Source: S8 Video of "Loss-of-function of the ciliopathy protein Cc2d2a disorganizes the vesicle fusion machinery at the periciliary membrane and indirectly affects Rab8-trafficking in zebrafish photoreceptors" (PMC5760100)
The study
The authors use live imaging and electron microscopy in zebrafish larvae to examine Rab8, a small GTPase linked to vesicle traffic, in rod and cone photoreceptors, and to test what the ciliary transition zone protein Cc2d2a does in this traffic.

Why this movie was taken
It is one of a set of recordings of tagged Rab8 paralogs in wild-type and mutant fish. It shows the retina of a live, anaesthetised cc2d2a-/- larva (5 days old per the methods) expressing mCherry-Rab8ba in rods under the rhodopsin promoter. The single greyscale panel shows mCherry-Rab8ba; brighter means more tagged protein. Labels: IS, inner segments; S, synapse (towards the bottom). The authors added an arrow pointing to one particle. Single focal plane, spinning disk, 60x objective, 1 frame per second, displayed at 15 frames per second. Recordings lasted 10 min; the file has about 300 distinct frames, so the length shown is uncertain. No clock or scale bar is visible in the supplied frames.

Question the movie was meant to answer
How is mCherry-Rab8ba distributed in rods lacking Cc2d2a, and how, if at all, do any labelled particles move?

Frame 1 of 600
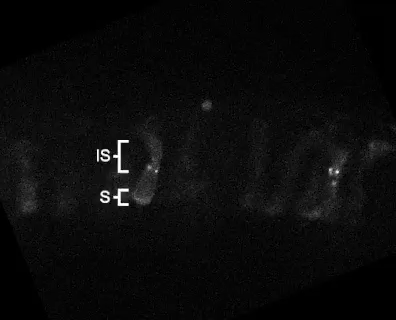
Rods make large amounts of membrane protein, notably rhodopsin, in the inner segment and send it on vesicles to the connecting cilium, through which it enters the light-sensing outer segment. Other cargo goes the opposite way, to the synapse. Rab8 cycles between a GDP-bound, largely cytosolic form and a GTP-bound form that sits on membranes and recruits tethering and fusion machinery; in other work it has been linked to rhodopsin carriers docking near the ciliary base. Cc2d2a belongs to the transition zone, the gate at that base. The movie asks where Rab8ba sits, and whether its carriers still move, when Cc2d2a is missing.

In the labelled mutant rod, mCherry-Rab8ba forms a diffuse pool through the inner segment and cell body, somewhat stronger at the synaptic end, probably mostly cytosolic protein plus unresolved small vesicles. Two bright puncta lie near the base of the inner segment, and another rod carries a similar cluster at a comparable level. Some Rab8ba is therefore concentrated in discrete structures despite the mutation, plausibly vesicles or Golgi/endosomal membranes, though overexpressed protein can also aggregate. No strong accumulation marks the apical end, where the cilium should arise. One frame cannot show whether the puncta travel.

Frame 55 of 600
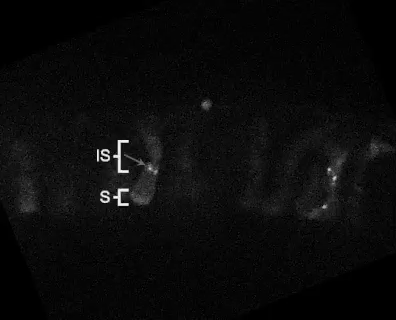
Rab8ba carriers in these mutant rods make fast, directed runs, so losing Cc2d2a has not frozen them. In the other rod, a punctum just below the cluster leaves it around frame 9 and within about four frames covers roughly a third of the way to the synapse, then creeps on toward the terminal. From about frame 43 a second punctum takes the same curved path and catches up with the first, leaving one brighter spot. Both can be followed from frame to frame, while the upper puncta stay put. A fast run followed by slow creeping fits kinesin-driven transport along a microtubule, since in photoreceptors generally microtubule plus ends face the synapse. The meeting could be fusion or close apposition.

In the labelled rod, the motion is local. The pair at the base of the inner segment touches, parts as one punctum dips toward the synapse, and closes up again, while a fainter punctum just above probably descends into the one the authors now point to. Loose tethering or switching between opposing motors could do this. Such movement argues against wholly inert aggregates. The diffuse pool is unchanged, and no apical accumulation develops.

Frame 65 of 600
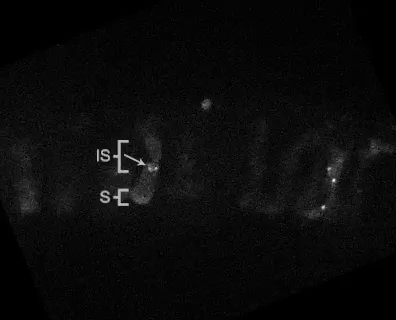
Rab8ba carriers in these rods are mostly in a local, non-travelling phase over these few seconds. In the labelled rod, the arrowed punctum and its neighbour stay paired at the base of the inner segment; they only shift from a slanted to a nearly level arrangement. Neither leaves toward the synapse or the apical end. Tethering, or brief motor pulls that cancel out, could hold them there, but movement this small could also be passive jiggling or a slight change in focus.

In the other rod, the punctum near the synaptic end barely advances, so its earlier displacement has slowed or paused. Stop-and-go motion is common for microtubule-based carriers elsewhere, though this one may have reached a docking site. Above it, the elongated signal in the cluster tightens into one compact spot while its upper neighbour dims; overlap or focal drift explains this as well as fusion would. The diffuse Rab8ba pool shows no clear redistribution.

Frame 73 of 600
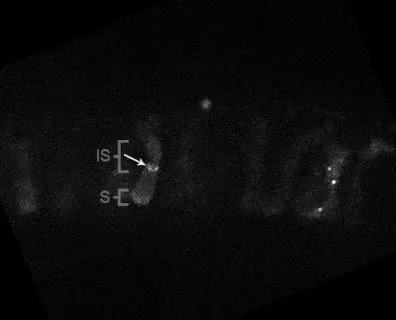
The Rab8ba-positive punctum near the synaptic end of the other rod moves again, which weakens the earlier idea that it had docked. It holds still at first, then makes a small step further toward and sideways along the synaptic end, and afterwards barely moves. Pause, short step, pause would fit a carrier whose motors engage its track only intermittently, probably a microtubule, though one step this small could also come from diffusion within the terminal. Higher in the same rod, the brightest punctum slips very slightly toward the synapse while its upper neighbour stays in place, so the puncta do not move as one body and whole-tissue drift cannot explain the lower one's step.

In the labelled rod, the arrowed punctum and its partner remain at the base of the inner segment. The signal on the arrowed side varies in outline, perhaps because several small vesicles lie below the resolution limit, but this is close to frame-to-frame flicker. No punctum travels toward the ciliary end.

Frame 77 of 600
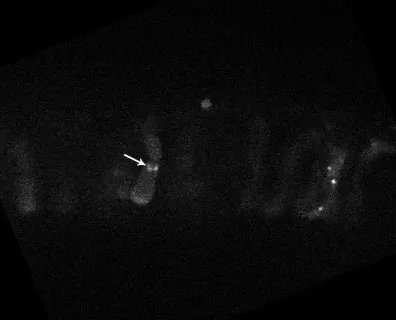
The Rab8ba-positive puncta remain in a pause over these few seconds, with no net transport in either rod. In the labelled rod, the arrowed punctum and its partner stay at the narrow junction between the inner segment and the broader cell body. The signal between them varies, sometimes resolving and sometimes bridging the pair, but this is no more than frame-to-frame flicker, so it does not show fusion. The geometry may help hold them there: in rods generally, the nucleus fills most of the cell body and leaves only a thin cytoplasmic path toward the synapse. That is a guess, since the nucleus is not labelled here.

In the other rod, all three main puncta essentially keep their places, including the one near the synaptic end that stepped earlier, consistent with another pause. Faint diffuse signal beside the labelled rod becomes visible as the text labels go; it probably belongs to a neighbouring, out-of-focus rod, not to newly recruited Rab8ba.

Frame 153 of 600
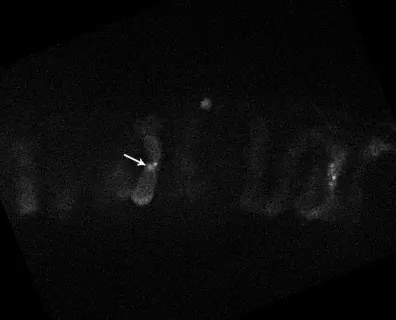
A Rab8ba carrier in the other mutant rod now runs back from the synapse toward the inner segment, so transport in this cell goes both ways. Early in the interval the punctum at the synaptic end reverses and retraces its curved path, covering about a third of the way to the cluster in some six frames (78–84). It then dims and is lost for several frames before a punctum appears just below the cluster and joins it. If this is the same particle, it has returned completely; dynein, which in photoreceptors generally walks toward the ciliary side, would be the likely motor. No burst of signal marks a fusion event.

The brightest punctum of the cluster meanwhile shifts toward the inner segment, leaving a chain of smaller puncta. From about frame 137 one punctum steps clear of the chain, further into the inner segment, and rejoins it within ten frames. Apically directed steps are therefore possible without Cc2d2a, though this one is short and does not reach the apical end.

In the labelled rod, the partner of the arrowed punctum dips briefly toward the synapse and returns, and the pair stays at the narrow junction. Still no Rab8ba accumulates apically.

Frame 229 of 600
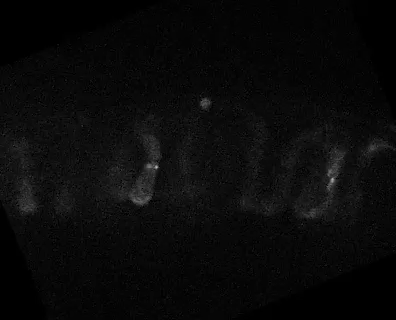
A Rab8ba carrier in the labelled rod makes its clearest directed excursion so far, out along the cell body and back. The partner of the arrowed punctum leaves it around frame 170 and slides along the edge of the cell body for about ten frames, to roughly a third of the way to the synapse. It waits there for about twenty frames, creeping only slightly further, then returns in about six to its old place. It is visible in every step, so this is one particle, and its neighbour held still, so tissue drift is excluded. The out-and-back path along the cell's edge fits a carrier switching from kinesin to dynein on a microtubule, probably beside the nucleus. The long wait could be tethering or balanced motors. This weakens the idea that the narrow junction traps these puncta.

In the other rod, the chain condenses to one dominant spot and later shows a second one again, with the brighter edging slightly toward the synapse; clustering, fusion or focus could explain this. A faint small punctum also leaves this cluster toward the synapse around frame 180 and fades, so dimmer carriers probably travel too. No Rab8ba builds up apically.

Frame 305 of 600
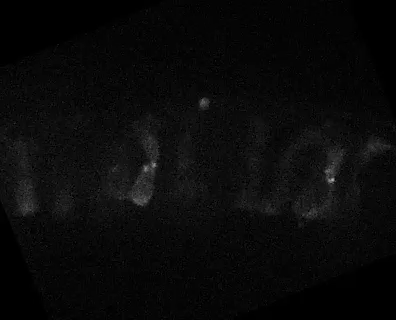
Rab8ba-positive puncta in the labelled rod are back in a local phase, while the other mutant rod sends out a fainter carrier. In the labelled rod the pair begins level at the base of the inner segment, then turns slanted as one punctum shifts slightly toward the inner segment and the other toward the synapse. It keeps that arrangement to the end. This settled reorientation fits two carriers shifting independently, held by tethers or opposing motors.

In the other rod, the dominant punctum holds its place, but a dim one appears just below it around frame 251 and moves in small steps to about halfway to the synapse by frame 285. It then fades; a spot reappears closer to the dominant punctum, and soon two spots lie side by side there. The dim carrier has probably returned, although arrival of another or a focus change would look the same. Its slow, halting outward course contrasts with the fast runs seen earlier, perhaps because its motors engage only intermittently.

A faint speck shows intermittently at a similar level in the dim rod beside the labelled one. Recurrence at this level hints at a shared organelle region, possibly Golgi or endosomes above the nucleus. Rab8ba still does not build up apically.

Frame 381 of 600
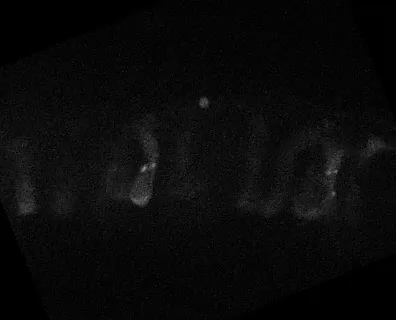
A Rab8ba-positive particle in the other mutant rod makes net progress toward the synapse, slower and more halting than the early runs in that cell. The brighter punctum of its cluster first barely moves, then steps away, stalls with a slight backward shift, and finally advances again, ending roughly halfway to the synapse after some sixty frames. The puncta it left stay at the same level, so tissue drift cannot explain the movement. This step, stall and reversal fits a carrier with kinesin and dynein competing on a microtubule. The same cell earlier moved a punctum a comparable distance in only a few frames, so the slow progress here probably reflects pauses and reversals, not a lack of fast motors. The punctum dims toward the end, from leaving focus or perhaps losing Rab8ba.

In the labelled rod, the pair keeps its slanted arrangement at the base of the inner segment. A faint third punctum appears lower down, inside the outline of the cell body, for about thirty frames around 320–350 and fades without a traceable run, probably by crossing the focal plane. Rab8ba still does not accumulate apically, so losing Cc2d2a leaves synapse-directed movement possible.

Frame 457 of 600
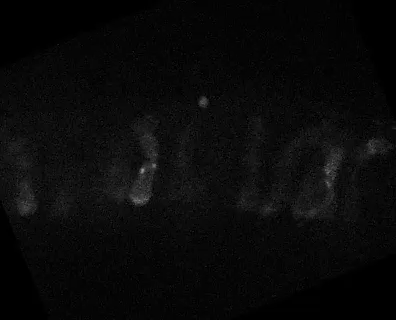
The Rab8ba carrier in the other mutant rod shuttles twice and then runs all the way back to its cluster. It first advances further toward the synapse, returns part of the way by about frame 400, goes out again by 412, and then moves apically without a visible break, arriving just below the upper puncta about ten frames later. It stays visible throughout, and the upper puncta keep their level. Its compact appearance at the turning points makes loss of Rab8ba from the membrane an unlikely reason for its earlier dimming. Repeated reversals along one path fit kinesin and dynein alternating on the same microtubule bundle, and the final return shows that Rab8ba carriers can still make a sustained run toward the inner segment without Cc2d2a. A fainter signal seen near the cluster shortly before that return is a separate particle. Late in the interval the puncta dim without net travel.

In the labelled rod, the slanted pair stays at the base of the inner segment, and the elongated punctum ends compact and well separated from its neighbour. The faint diffuse signal at the apical end is steady, and no puncta gather there.

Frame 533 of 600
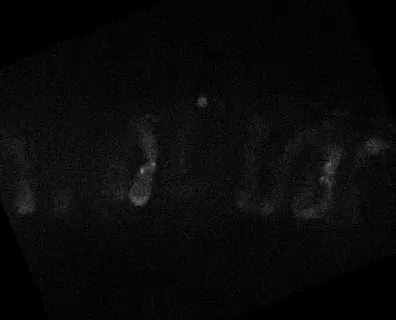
The Rab8ba-positive puncta in the other mutant rod approach each other and separate again, without sustained travel. The upper one brightens at its old position, so its recent fading was more likely a loss of focus than Rab8ba leaving the membrane. The lower one dims, then reappears bright and closer to it. The two nearly merge and then resolve once more, so their contact was probably close apposition and not lasting fusion, though a different particle could have come into focus.

The lower punctum then shifts sideways off the bright cytoplasmic strand, to the side of a dim oval that is probably a nucleus, while the upper one ends slightly nearer the inner segment. Such independent motion excludes simple tissue drift and fits brief, opposing motor pulls or loose tethering. The strand that the earlier long runs followed passes beside this oval, as expected if the nucleus leaves only a narrow route to the synapse.

In the labelled rod, the slanted pair stays at the base of the inner segment, and no puncta gather at its faint apical end.

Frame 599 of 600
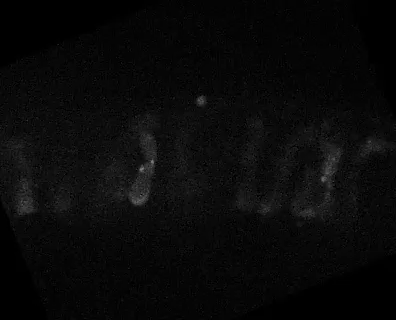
The Rab8ba puncta in the other mutant rod end the recording still rearranging locally. Two resolved spots first give way to one bright spot between their former levels; this then fades into the diffuse pool, and weaker spots return before one compact punctum dominates, at about the level the lower one held before. Clustering and partial dispersal of vesicles would fit, but passage through the focal plane fits equally well, so neither fusion nor release of Rab8ba from the membrane is shown.

In the labelled rod, the slanted pair stays at the base of the inner segment, briefly bridged and then resolved again. The interior of its cell body remains about as bright as the inner segment, under the same bright synaptic cap as before, so no clear nuclear void appears; tagged protein inside the nucleus, or cytoplasm above and below it, could fill the space.

Overall, without Cc2d2a, Rab8ba remains largely diffuse with a few mobile puncta. These mostly jostle locally but make occasional runs toward the synapse and back toward the inner segment, while the apical end stays faint, without puncta. Whether this differs from normal rods requires the wild-type recording.

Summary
Rods make membrane cargo in the inner segment and send it apically to the cilium or basally to the synapse. Rab8 switches between cytosol and membranes and helps carriers dock. In these cc2d2a-/- rods, mCherry-Rab8ba stays mostly diffuse, strongest at the synaptic end, with a few bright puncta. The file holds 600 distinct images, which at one per second matches the stated ten minutes, so one frame is probably about one second.

In the labelled rod, two puncta sit at the base of the inner segment from frame 1 to 599. They tilt and rearrange locally, and one makes an out-and-back excursion along the cell body (170–206). In the other rod, two puncta run fast toward the synapse (9–13, 43–47) and meet; the joint spot turns back from frame 78 and probably rejoins the cluster by 96. A dimmer one probably goes halfway and returns (251–300). Another steps toward the synapse (315–392), shuttles, and returns to the cluster (412–422). Fast runs, pauses and reversals along one path would fit opposing motors on microtubules.

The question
Without Cc2d2a, Rab8ba is distributed as a diffuse pool plus a few discrete puncta, mainly at the base of the inner segment; none gathers at the apical end (frames 1, 229, 599). The puncta remain mobile: most jostle locally (73), while some make long moves in both directions, followed from frame to frame as neighbouring puncta hold their level, so tissue drift does not explain them. Returns toward the inner segment are as clear as runs toward the synapse, but none was seen to continue to the ciliary base. The companion wild-type recording of the same protein (S6) also shows puncta that shuffle, pause, reverse and occasionally run toward the synapse and back, so the kind of movement looks preserved. Too few mutant rods with puncta are visible to compare their number or speed, and the puncta are not shown to be rhodopsin carriers. Other work on the related Rab8a reports abnormal localisation in cc2d2a mutants (PMC4617701).

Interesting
1. Rab8ba puncta persist at the base of the inner segment in the labelled rod and at a similar level in another; in the wild-type recording several also sit in the middle or apical part of the inner segment. The basal site could mark a Golgi station, which in zebrafish cones lies just apical to the nucleus (PMC2880287), endosomes, or aggregated overexpressed protein, although fast shuttling argues against wholly inert aggregates. Position: confident; identity and difference from wild type: low. Test with Golgi and endosome markers, lower expression and correlative electron microscopy.

2. The longest excursions run between this region and the synaptic side, and back. Rab8ba may also serve synaptic or recycling traffic. The stronger synaptic signal alone does not show this: wild-type rods have the same bright cap, and terminal volume could explain it. Confidence: high for movement, low for function. Test with volumetric tracking, synaptic cargo labels, microtubule disruption and a GDP-locked Rab8ba.

3. Faint diffuse signal lies steadily beyond the bracketed inner segment (frames 1, 381, 599). It could be Rab8ba in an outer segment, out-of-focus signal or autofluorescence. Wild-type rods also show diffuse signal in the region marked as outer segments, so it is not evidence of a defective ciliary gate. Confidence: low. Test with outer segment and cilium markers, unlabelled siblings and matched wild-type rods.

